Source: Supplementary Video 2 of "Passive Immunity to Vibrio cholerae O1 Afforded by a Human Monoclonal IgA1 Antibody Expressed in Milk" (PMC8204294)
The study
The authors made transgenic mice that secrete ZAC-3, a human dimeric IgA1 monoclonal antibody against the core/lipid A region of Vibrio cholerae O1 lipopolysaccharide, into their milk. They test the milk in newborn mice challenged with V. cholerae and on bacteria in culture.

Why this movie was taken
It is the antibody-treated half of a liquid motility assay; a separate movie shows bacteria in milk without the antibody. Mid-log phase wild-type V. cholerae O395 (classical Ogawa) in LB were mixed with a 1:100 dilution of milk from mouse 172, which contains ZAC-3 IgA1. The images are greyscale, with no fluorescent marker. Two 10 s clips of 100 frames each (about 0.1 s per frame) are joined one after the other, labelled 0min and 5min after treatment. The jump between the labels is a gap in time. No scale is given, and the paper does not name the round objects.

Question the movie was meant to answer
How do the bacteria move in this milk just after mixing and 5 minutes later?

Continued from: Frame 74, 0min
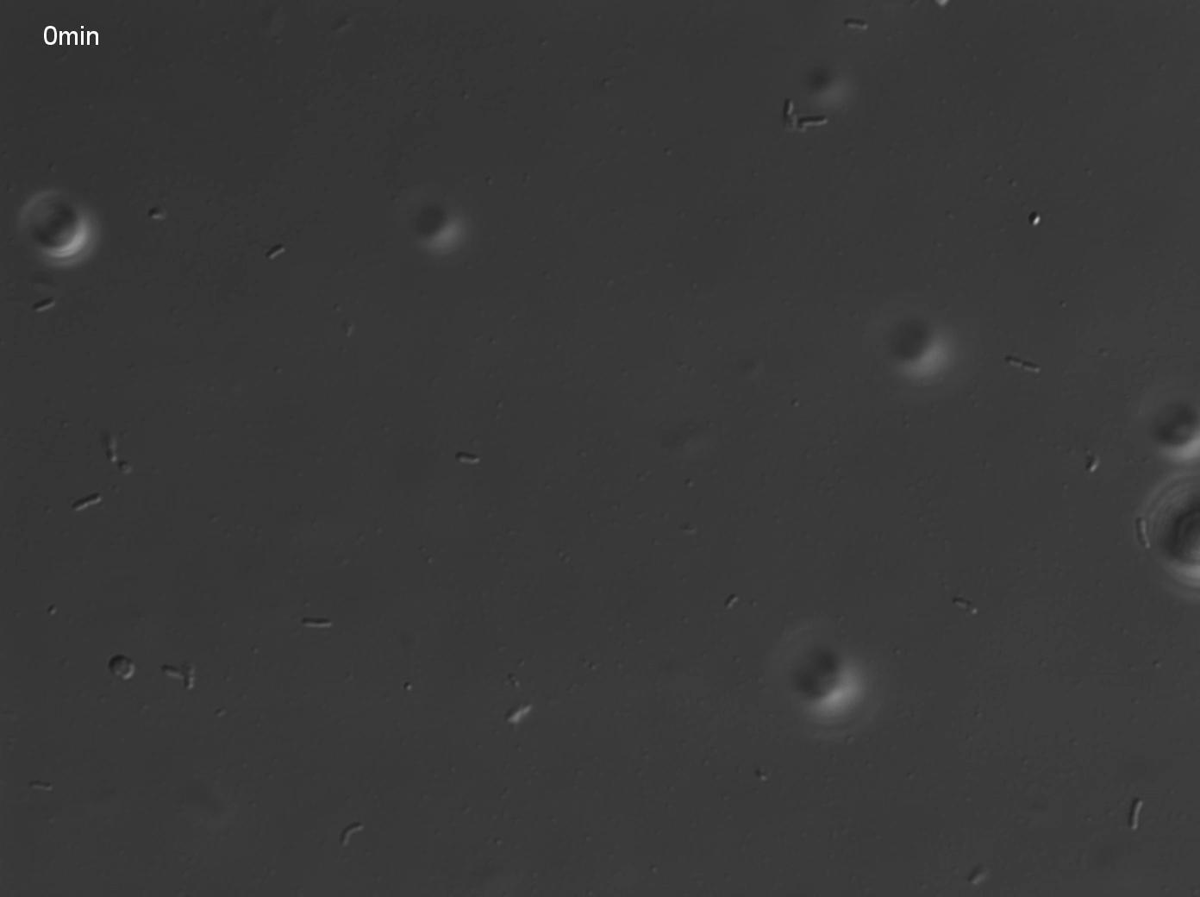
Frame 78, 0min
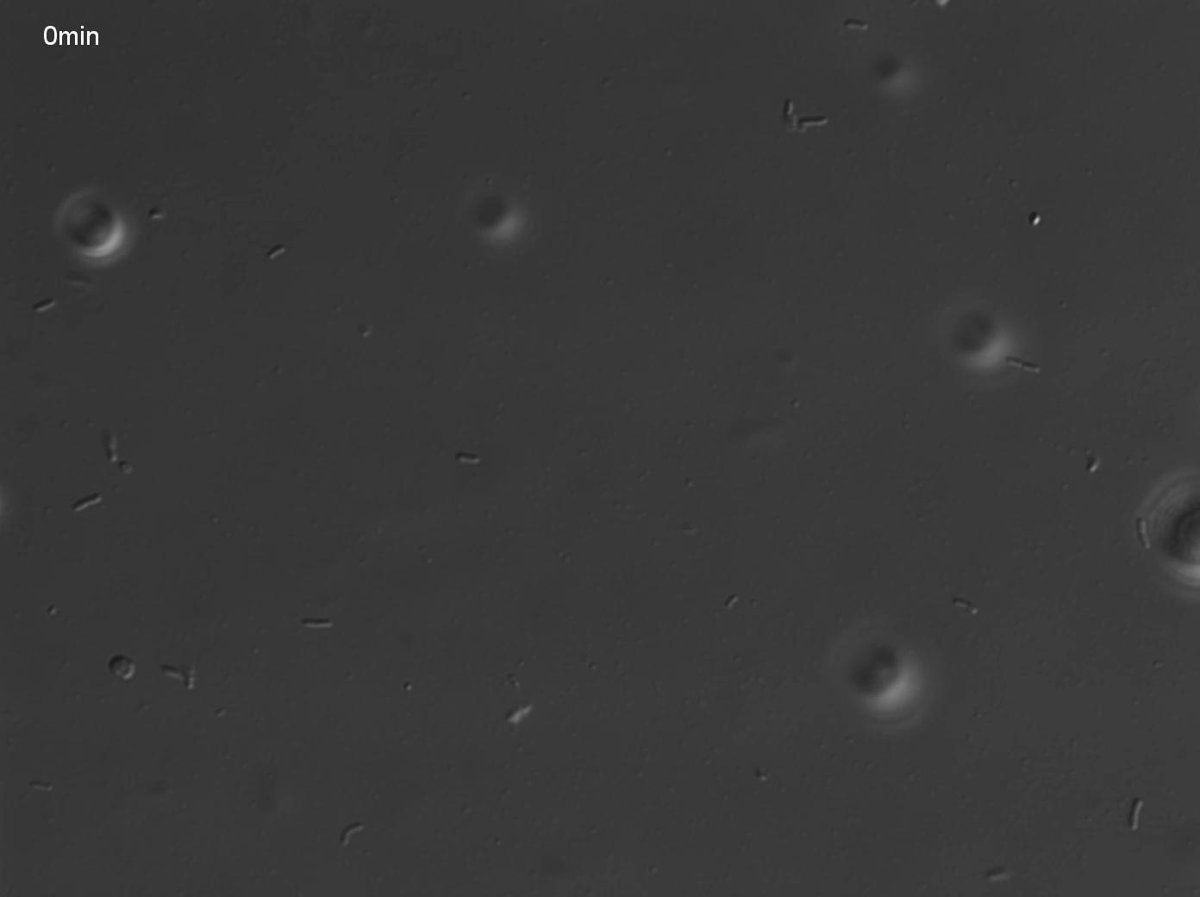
The creeping rod at the bottom edge now swings from an oblique angle back toward the flow axis over about 0.4 s, still moving downstream at roughly 0.3 of the blurred globules' speed. A loose rod near a wall is expected to turn in shear, and slow travel with no dash favours passive tumbling over propulsion; Brownian wobble or weak flagellar torque could contribute. A tiny body in the left half drifts at a similar slow pace, consistent with both lying in slow fluid near the glass.

The attached vibrios make no headway. The long rod to the right shows two segments in line, probably a late-dividing cell or unseparated daughters, as expected in mid-log growth. Division would explain this end-to-end contact without ZAC-3 cross-linking. A probable fat globule just reaches its near end, and the rod keeps its place and angle so far. No clumps form, and the cause of the stillness remains unresolved.

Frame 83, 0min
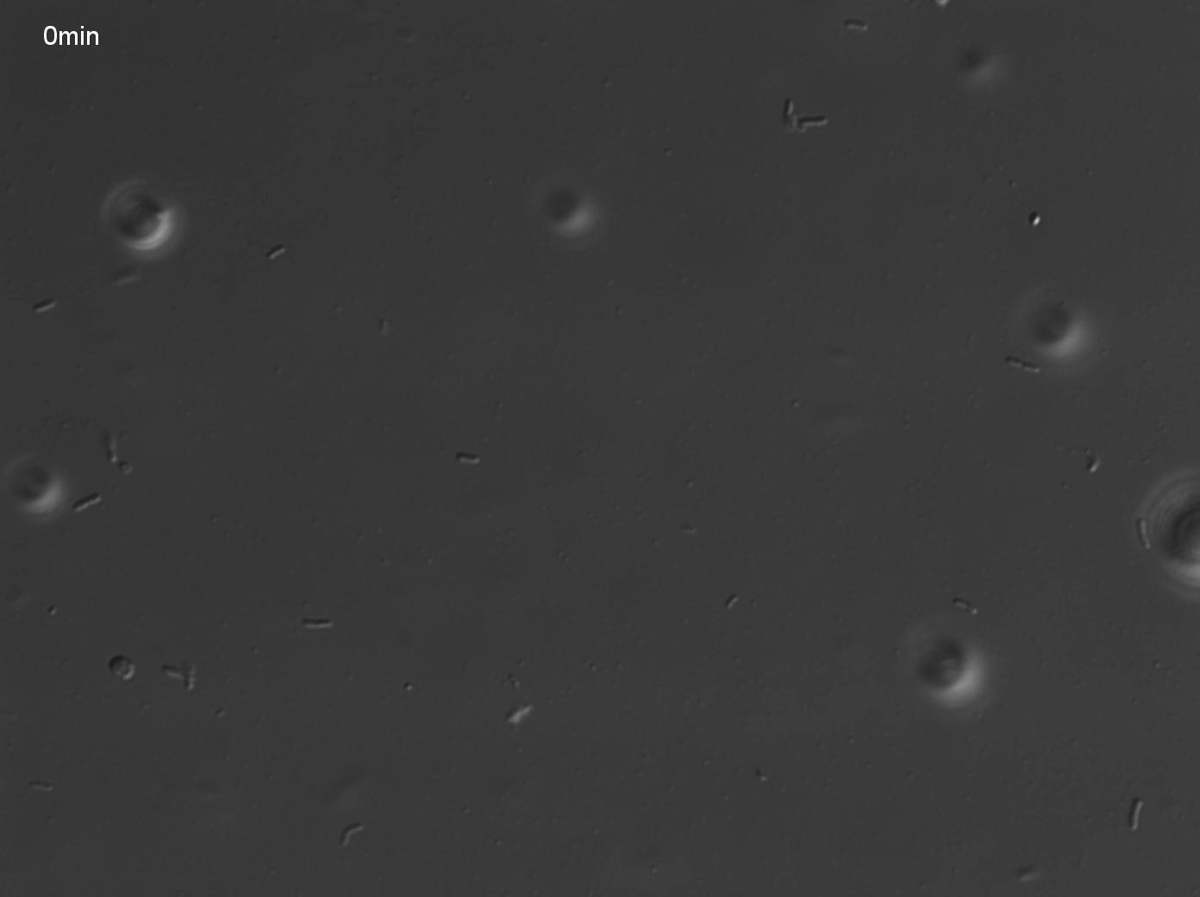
The long two-segment vibrio on the right now completes its test, and both segments are held on the glass. The probable fat globule skirts it and moves clear over about 0.5 s, leaving the rod at the same place and angle with its segments still in line. A globule passing this close neither drags nor bends it, so it is anchored along its length or at more than one point. The other attached cells and pairs also make no headway.

The loose cells still follow the stream. The rod at the bottom edge moves downstream at roughly 0.4 of the blurred globules' speed, slightly faster than before. It may have risen into quicker fluid, though weak thrust cannot be excluded. A faint elongated body, possibly a vibrio, keeps pace with the sharper globule at the upper left. That globule has just reached a small body beside it, with the outcome unclear. No clumps form, and the cause of the stillness remains unresolved.

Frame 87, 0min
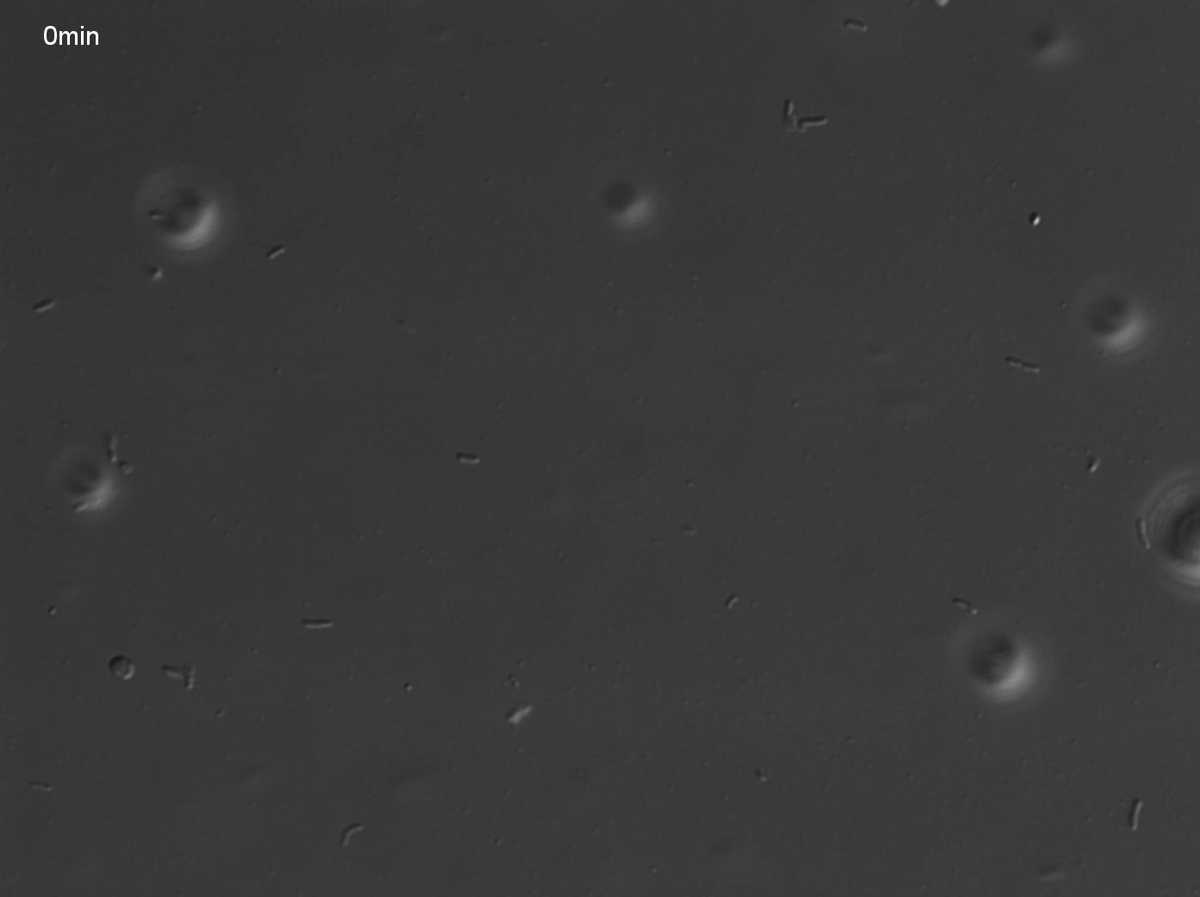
The loose vibrio-like body below the sharper globule at the upper left probably tumbles in the shear over about 0.4 s. It starts as a faint, elongated body and becomes compact and sharper, as expected if a rod tips end-on while moving toward the focal plane. It travels downstream at about 0.7 of that globule's speed, so it no longer keeps pace as I noted earlier. It makes no dash of its own. Passive turning accounts for this, though weak flagellar torque cannot be excluded. The bottom-edge rod still drifts at roughly 0.4 of the blurred globules' speed.

The other in-focus vibrios make no headway. The small body the upper-left globule had reached now shows near the globule's trailing side, about where it was, so it is probably held below. Another probable fat globule is overlapping the single rod at the far left and just reaching the contacting cells beside it; that test is unfinished. No clumps form, and ZAC-3's role remains unresolved.

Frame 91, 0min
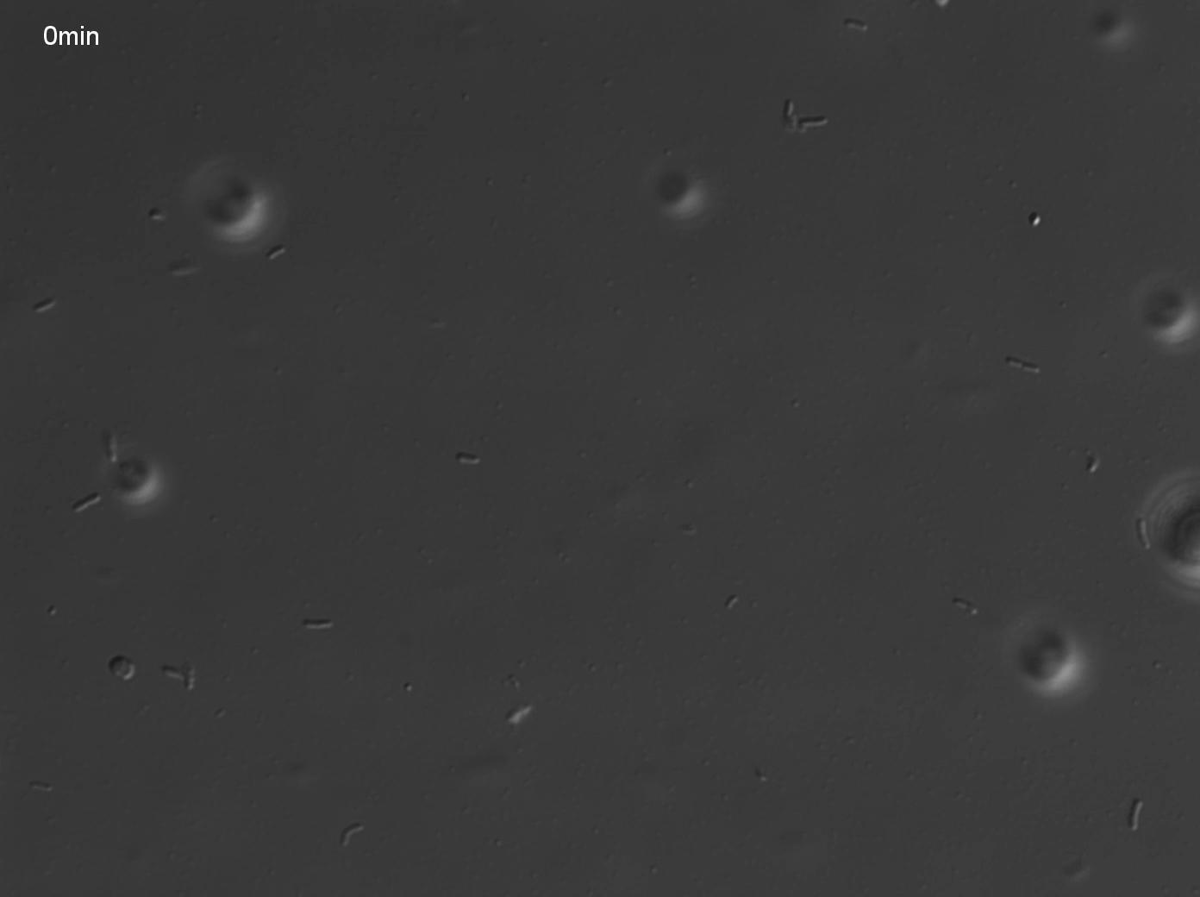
A loose vibrio is tumbling passively in the shear, and its next turn strengthens that reading. The compact, probably end-on cell below the upper-left globule becomes elongated again over about 0.4 s, lying near the flow axis. It advances at roughly half to 0.6 of that globule's speed without darting. A fainter elongated body, possibly another vibrio just upstream of the long two-segment cell, tilts while drifting downstream, and the bottom-edge cell also appears shorter and more oblique. Turning at several depths fits rods rotated by flow, though weak flagellar torque cannot be excluded.

The attached cells still make no headway. The far-left rod is uncovered in its former place, so the passing globule did not dislodge it; the contacting cells beside it remain partly covered. The small body behind the upper-left globule is fully exposed where it was, completing its test. That globule has drawn closer to the speed of its slower neighbours but still trails the fastest one, at about three-quarters of its pace. No clumps form, and ZAC-3's contribution remains unresolved.

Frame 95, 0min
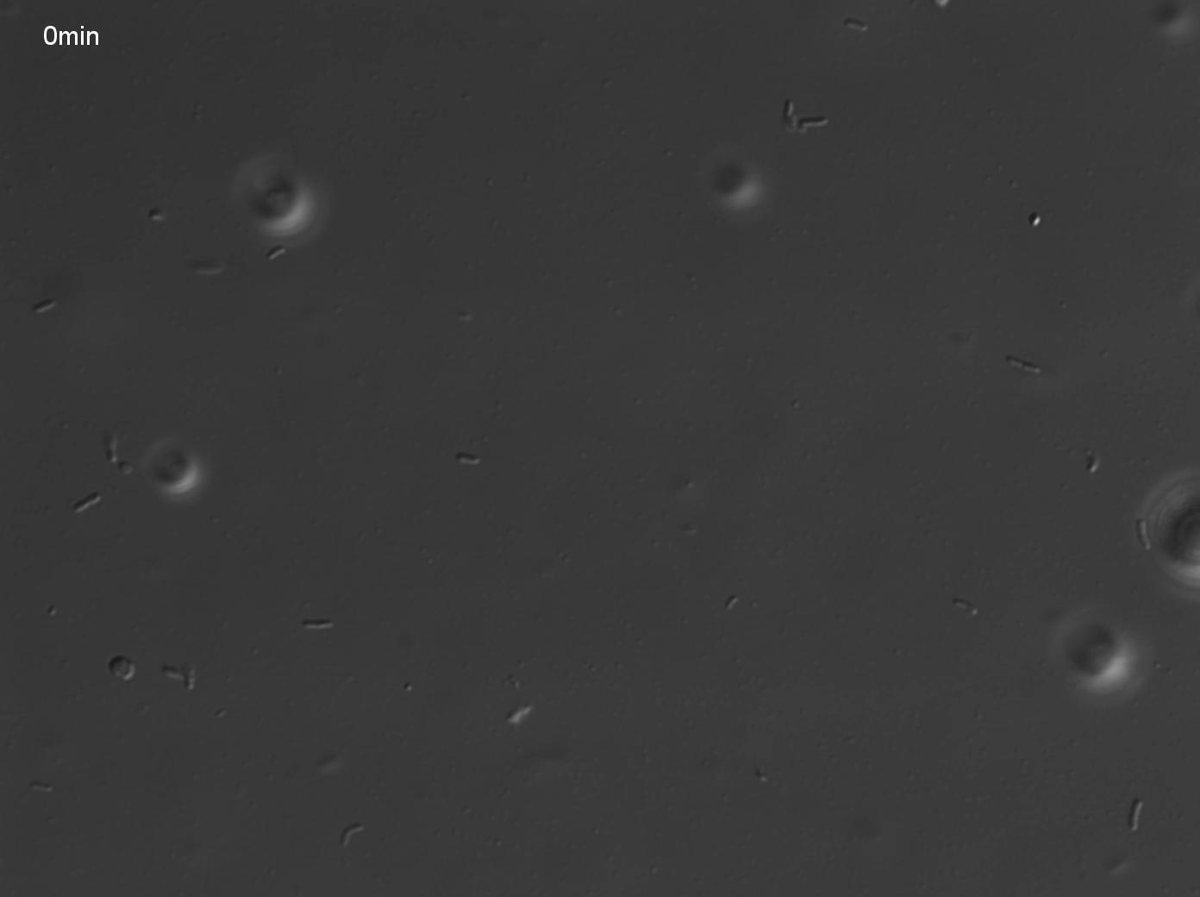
The contacting vibrios at the far left are both held on the glass. The probable fat globule has cleared them over about 0.4 s and exposes the rod and the small body at its lower end, still joined in a bent outline. The flow did not drag them off or swing one about the other, though unfinished division or ZAC-3 cross-linking could equally explain the contact. Other attached cells make no headway. The upper-left globule is just reaching another short rod, which so far keeps its angle.

The loose cell below that globule stays nearly aligned with the flow and advances at roughly 0.6 of its speed. The faint body above the two-segment cell becomes more compact while drifting at about three-quarters of the fastest globules' speed, as expected if a rod tips toward end-on, though blur also changes its outline. Neither darts.

The upper-left globule still lags the fastest globules, at roughly three-quarters of their speed, in keeping with slower flow near the focal plane. No clumps form.

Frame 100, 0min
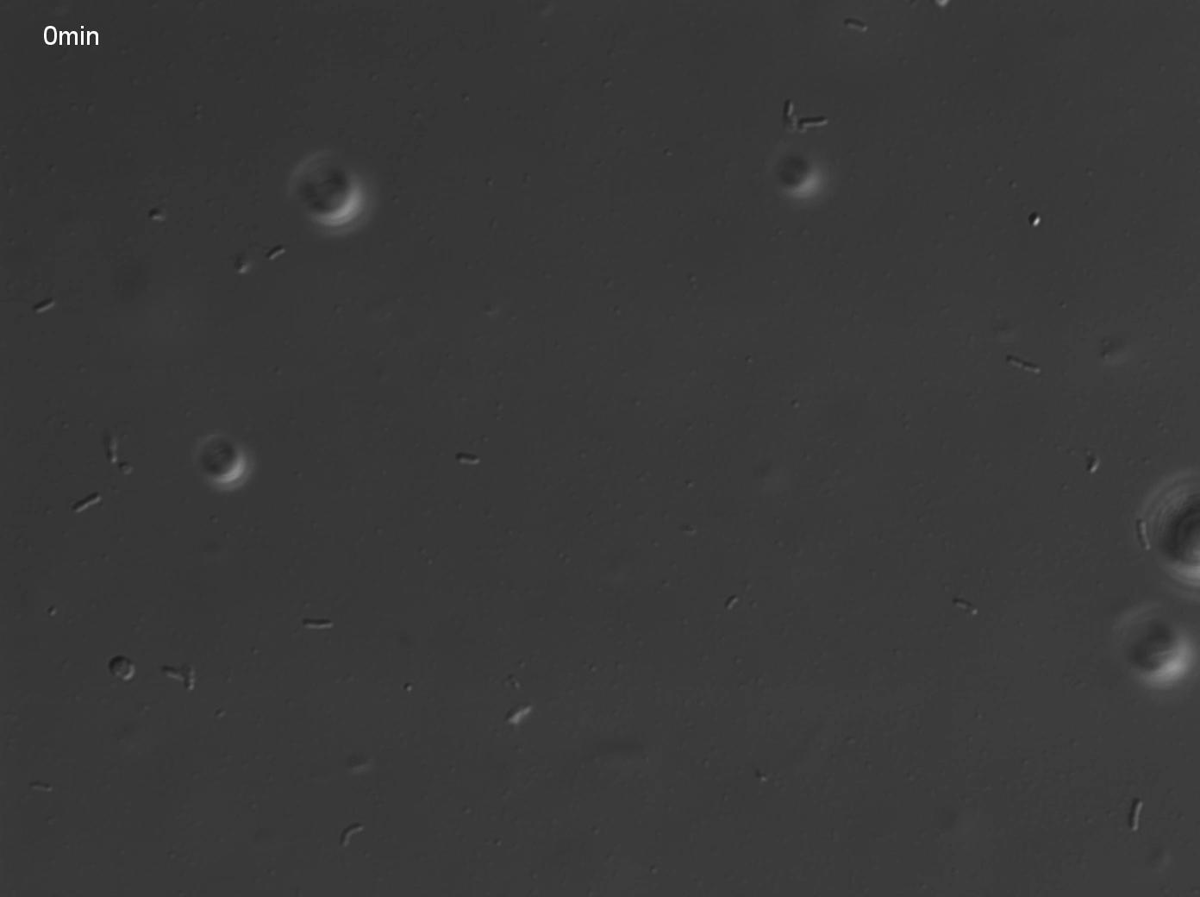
The loose vibrio in the upper left has probably completed a half-turn, the clearest sign so far that shear is tumbling it. Compact about 1.3 s ago, it then lay stretched along the flow, and now shortens into a compact, probably end-on body within about 0.3 s. A rod in shear is expected to linger along the flow and then flip quickly, with no motor needed. It advances at roughly 0.7 of the nearby globule's speed without a dash, though weak thrust cannot be excluded.

The attached rod that the upper-left globule had reached is uncovered at its old place and angle, so it too is held on the glass. Other attached cells make no headway. A faint body just downstream of the two-segment cell, possibly a vibrio, drifts at about globule speed.

Over nearly 10 s, loss of swimming has come without clumping. Because it is already present at 0min, any ZAC-3 effect must have acted during mixing and mounting; the untreated-milk movie is still needed to assign the cause.

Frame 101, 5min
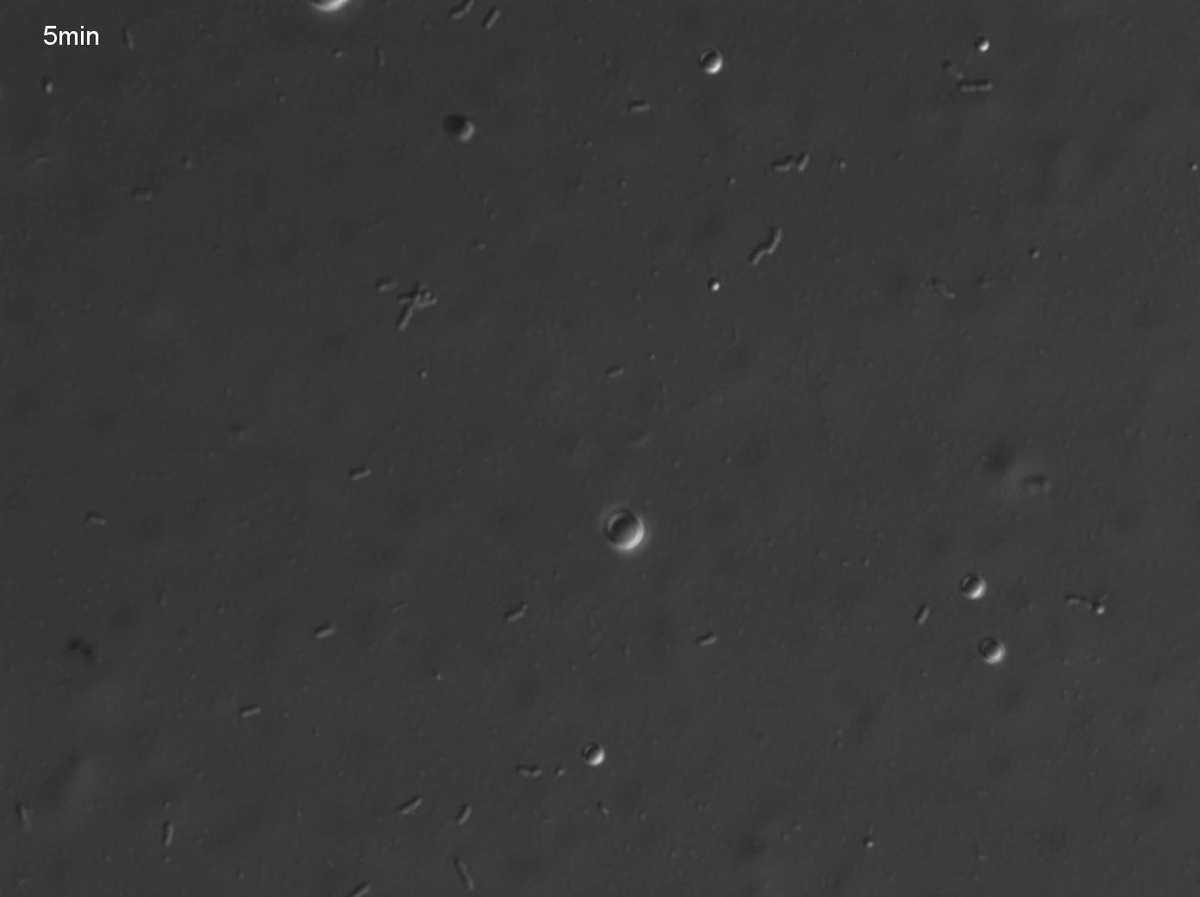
Five minutes after mixing, the vibrios are still mostly dispersed, but a small cluster now appears among them. In the upper left, several rods, perhaps four to six, meet at different angles, with another lying just beside them. Unfinished division normally leaves daughters end to end, so this crossed arrangement fits cross-linking better than the earlier pairs did, and dimeric ZAC-3 bridging LPS on neighbouring cells could produce it. The bent chains in the upper right could still be dividing cells.

The rods and globules do not match those in the first clip, so this is probably a different field. The cluster was not seen forming and may have been present before, and the apparently greater number of sharp rods need not mean that more cells have settled. With most cells still single, agglutination at this scale would not account for widespread loss of swimming. One frame cannot show whether these cells swim; the following frames must test that.

